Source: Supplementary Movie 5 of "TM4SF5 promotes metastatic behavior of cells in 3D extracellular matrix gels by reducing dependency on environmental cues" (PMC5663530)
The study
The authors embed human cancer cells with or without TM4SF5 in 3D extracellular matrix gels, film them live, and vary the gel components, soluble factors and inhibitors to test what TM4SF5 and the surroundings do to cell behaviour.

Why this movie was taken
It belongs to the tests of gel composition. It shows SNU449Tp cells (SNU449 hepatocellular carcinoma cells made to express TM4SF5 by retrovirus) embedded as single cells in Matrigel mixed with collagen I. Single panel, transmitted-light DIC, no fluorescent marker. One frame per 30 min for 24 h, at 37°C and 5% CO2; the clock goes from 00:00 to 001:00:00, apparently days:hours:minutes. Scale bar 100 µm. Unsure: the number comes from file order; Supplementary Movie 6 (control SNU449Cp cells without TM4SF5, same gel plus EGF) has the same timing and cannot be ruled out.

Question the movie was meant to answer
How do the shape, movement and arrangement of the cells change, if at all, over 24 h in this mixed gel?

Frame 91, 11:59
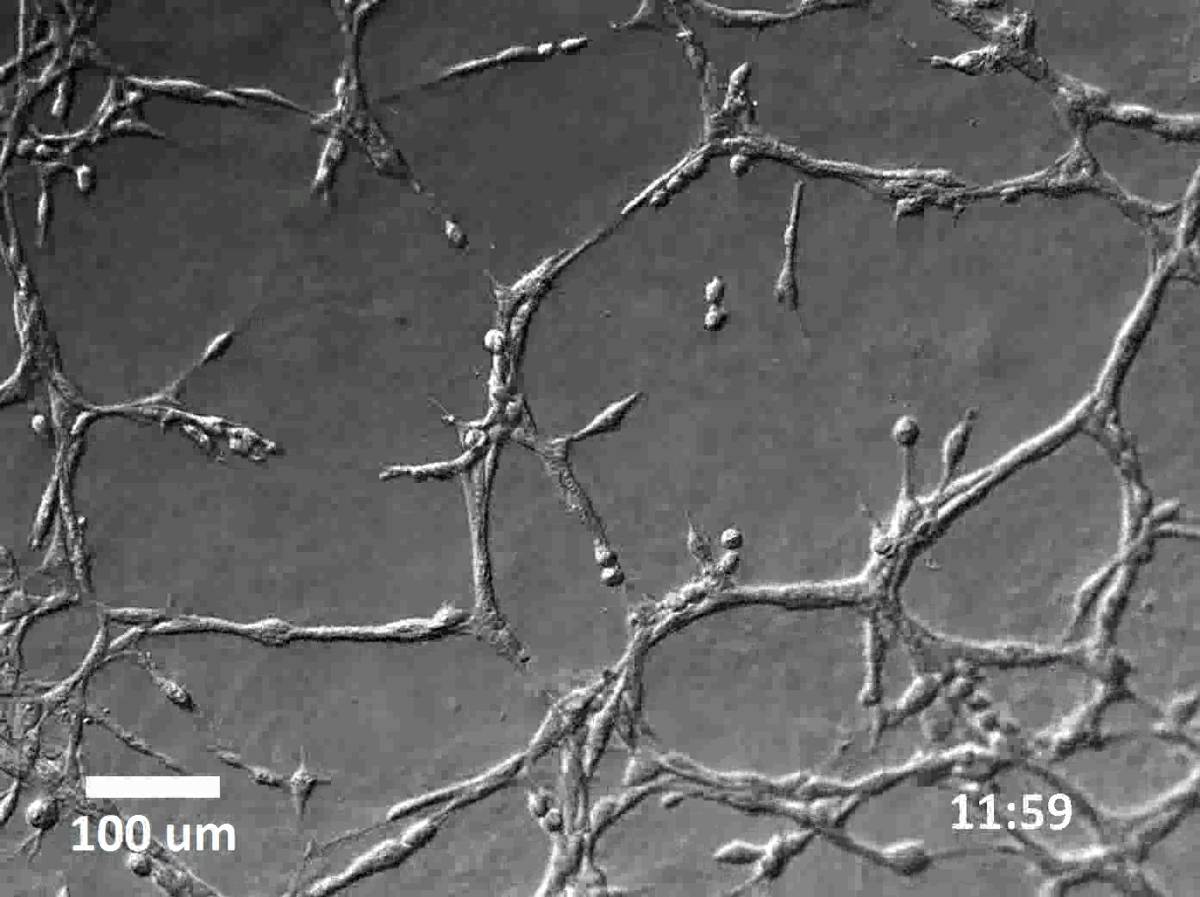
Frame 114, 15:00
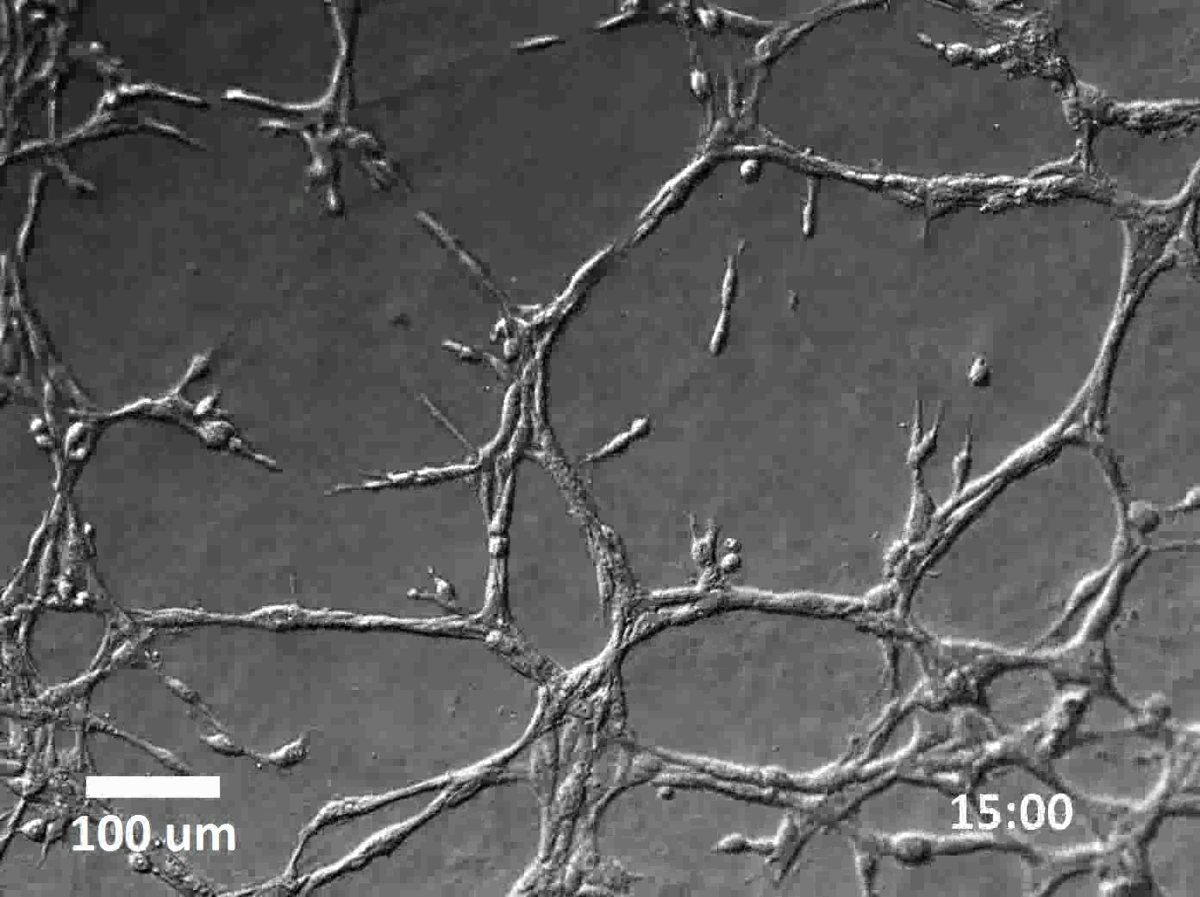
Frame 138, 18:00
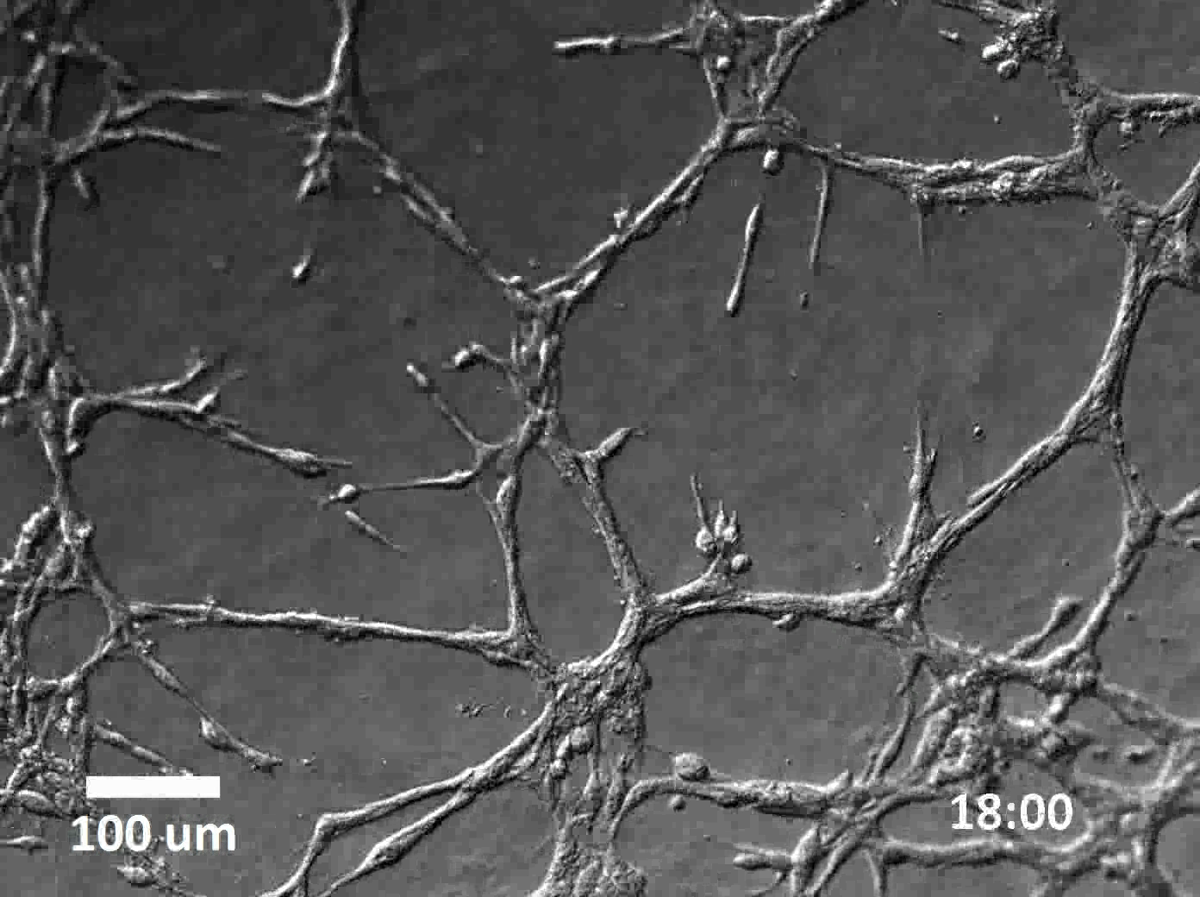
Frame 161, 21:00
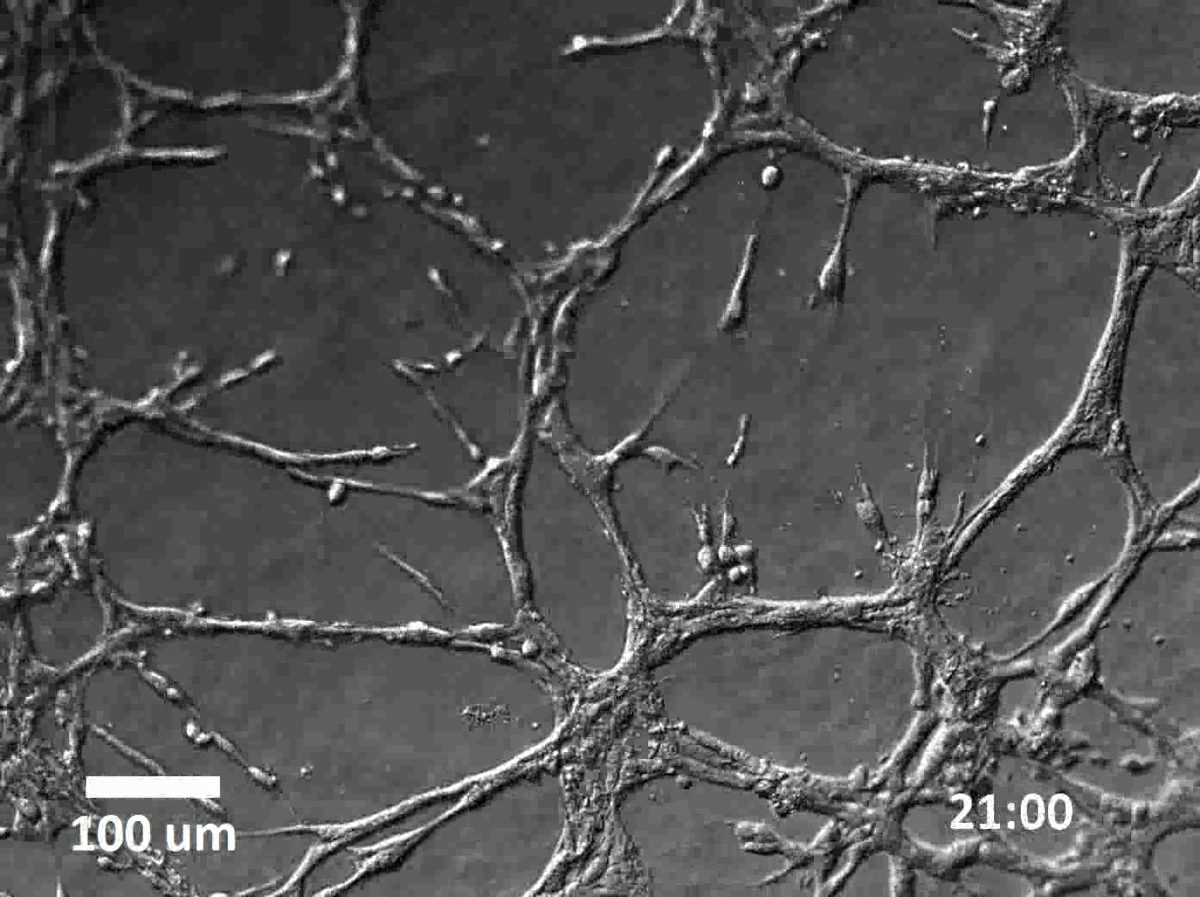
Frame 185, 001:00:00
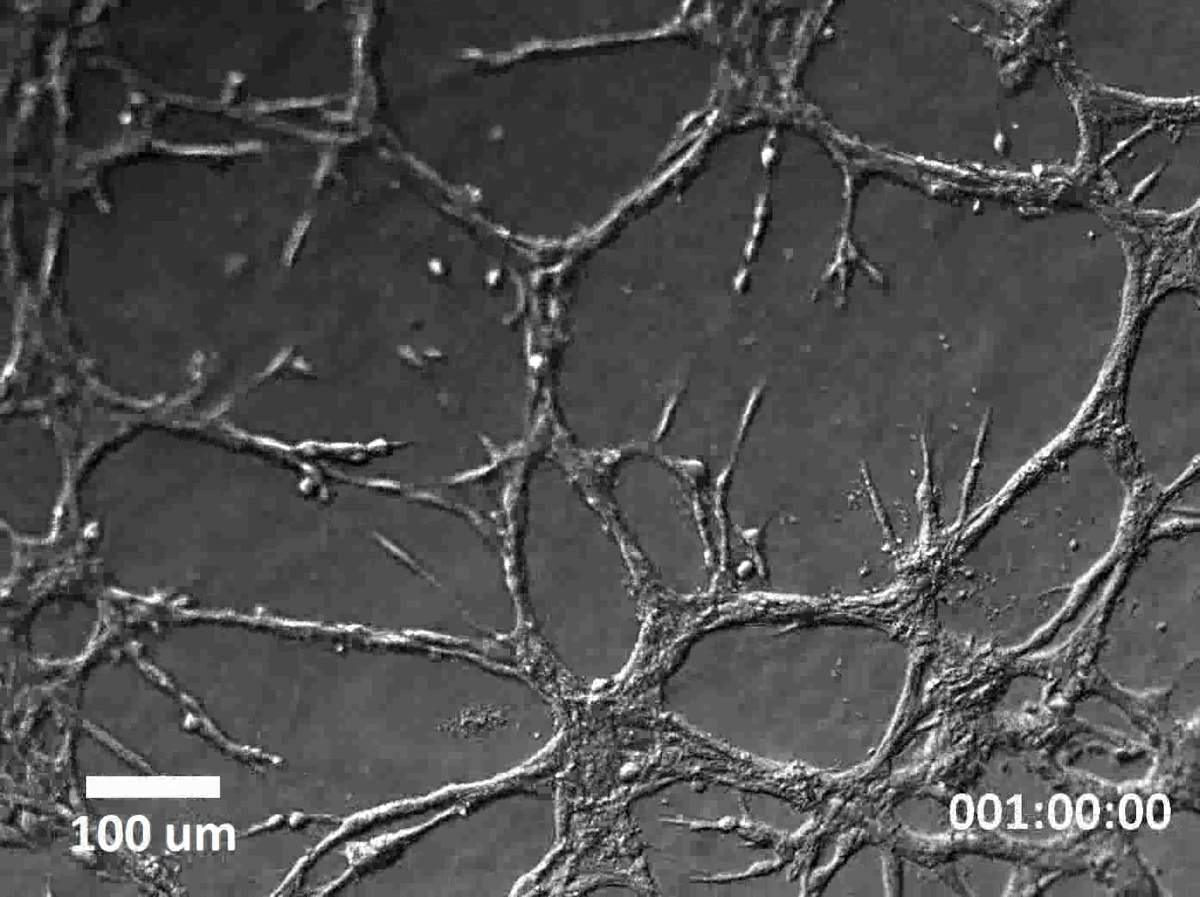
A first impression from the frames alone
A halo of micrometre-scale particles builds up around one ageing hub and its spikes. The notes do not describe this. Until about 15:30 the matrix beside this hub is fairly clean. From about 18:30 small separate granules appear around the hub, along its edge and at the tip of its leftmost spike, and they are denser by 22:00 to 001:00:00. They cluster near this hub and its repeatedly extending and retracting processes, while most of the open mesh has only isolated specks, so the source is probably local. Possible sources are apoptotic fragments, blebs, migrasome-like bodies or retraction-fibre remnants left by withdrawn processes, or matrix fragments from proteolysis. Shed bodies could mark tracks for later cells. TM4SF5 is tetraspanin-related, and tetraspanins are known to function in migrasomes and extracellular vesicles, which makes that option worth testing, but nothing here identifies the particles.

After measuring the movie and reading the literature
Late granules by a junction: shedding not shown
Small granules become visible around one junction of the cancer-cell network late in the movie, but the focus shifts into that corner over the preceding hours and a similar patch appears where no cell was seen, so the movie cannot show whether cells shed them, and focus does not explain all of their timing.

The test that would settle this, a focal stack or a marker, cannot be done on this file; the cause of the granules is therefore untested.

In a Matrigel-collagen gel these liver cancer cells pull into cords joined at hubs. The first reader saw tiny particles build up around one hub late in the day and suspected shedding by cells or retracting spikes.

What is seen: granules do become visible there. Fifty to a hundred pixels from the hub there are 0-3 spots between 13 and 20 h and 11 at 24 h; the mesh to its right rises from 2 at 20 h to 9, while the left mesh stays at 0-4. The final density is the highest of eight hubs sampled, although another came close at 20 h.

Two things weaken 'build-up'. First, the focus moves. The sharpest region travels from upper left at about 6 h to lower right at 20-24 h, and sharpness at this hub rises from 0.30 at 15 h to 0.45 at 22.5 h. Both of the two granules already beside the hub brighten, one about fourfold and one about 2.5-fold. Heavy compression also turns faint detail into flat blocks. So the earlier 'clean' gel does not show that granules were absent. Second, the granules are not confined to this hub: a larger patch emerges in the lower-left mesh with no cell seen on it from 7 h. Of three clusters examined, only the one beside the leftmost spike clearly lies where cells had been. I saw no granule leave a spike.

Several measurements go against focus. Of 39 late granules traced back, 30 appear after 20 h and 18 after 21 h, yet the reference granules had levelled off by 18 and 21 h and the nearest diagonal cord was nearly as sharp at 16.5 h as at the end. The lower-left patch also expands and changes its pattern, and texture at the start does not predict the later granules. Granules at another depth could explain the delay, but so could real deposition, matrix clumping or slow microbial growth.

Other movies do not help: none of three opened shows a similar halo by eye, but the likely control s007 defocuses and the other two use different gels or formats. The parts of the paper read do not mention granules. Migrasomes of similar size are known; nothing here identifies them.

Verdict: a real late appearance, but neither accumulation by shedding nor a pure focus effect is shown. Focus plus compression is the provisional leading reading (about 45%), ordinary cell debris next (about 30%).

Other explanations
Ordinary cell debris (blebs, apoptotic fragments) newly deposited: ~30%. For: late timing (30 of 39 after 20 h) and highest final density of 8 hubs. Against: 0 release or death events seen at the source; the lower-left patch has no visible source cell.
Migrasomes or retraction-fibre remnants: ~5%. For: size fits 0.5-3 um; cells had occupied the site of the cluster beside the left spike (distance 0 at 3.5-6 h, 11-11.5 h); a bead string at 18-18.5 h precedes the spike. Against: only 1 of 3 clusters examined clearly lies where cells had been (the lower-left patch does not; the right cluster's single near approach, 3 px at 9 h, may be a mask artefact); no marker.
Matrix clumps or fragments made by pulling or proteolysis: ~10%. The paper shows matrix remodelling (Fig 3); DIC cannot identify matrix.
Slow microbial microcolonies: ~7%. For: stationary patches gaining granules (lower-left active area ~250 to 1911 px, 12-24 h). Against: slow, no free organisms seen.
Codec noise alone and other: ~3%. Many granules persist over successive images.

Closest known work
Nearest opened: PMC10518826 (passages; review of migrasomes and tetraspanins in liver cancer): 0.5-3 um bodies at tips or crossings of retraction fibres. Same size range and tumour type; differs because those are identified structures on fibres and here nothing is identified. What is left as new: only an unexplained late granule excess at one hub in one movie.
PMC5663530 (source, opened): same experiment; reports networks and matrix remodelling, not granules.
PMC9091308 (abstract only): vesicle-rich trails used by MCF10CA breast cancer cells.
PMC9950420 (abstract only): Tetraspanin 4 in migrasome maturation.
A TM4SF5-vesicle search returned no direct match apart from the source.

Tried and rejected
First detector mostly found compression blocks; replaced by a directional DIC spot detector with spatial controls. Early texture did not predict late granules (null). Tracker displacements not used because it jumps between neighbours; P1's values before 15 h (29 at 9 h, near 0 at 14 h) are unreliable, so I withdrew an earlier statement that both reference granules rose fourfold. Pattern-persistence test weak because the cord control also scored low. Cell mask that dropped single cells rerun keeping them; late in the movie that mask includes the lower-left patch itself. s007 cannot serve as a negative because it defocuses. Not possible here: focal stack, markers, replicate of the condition.

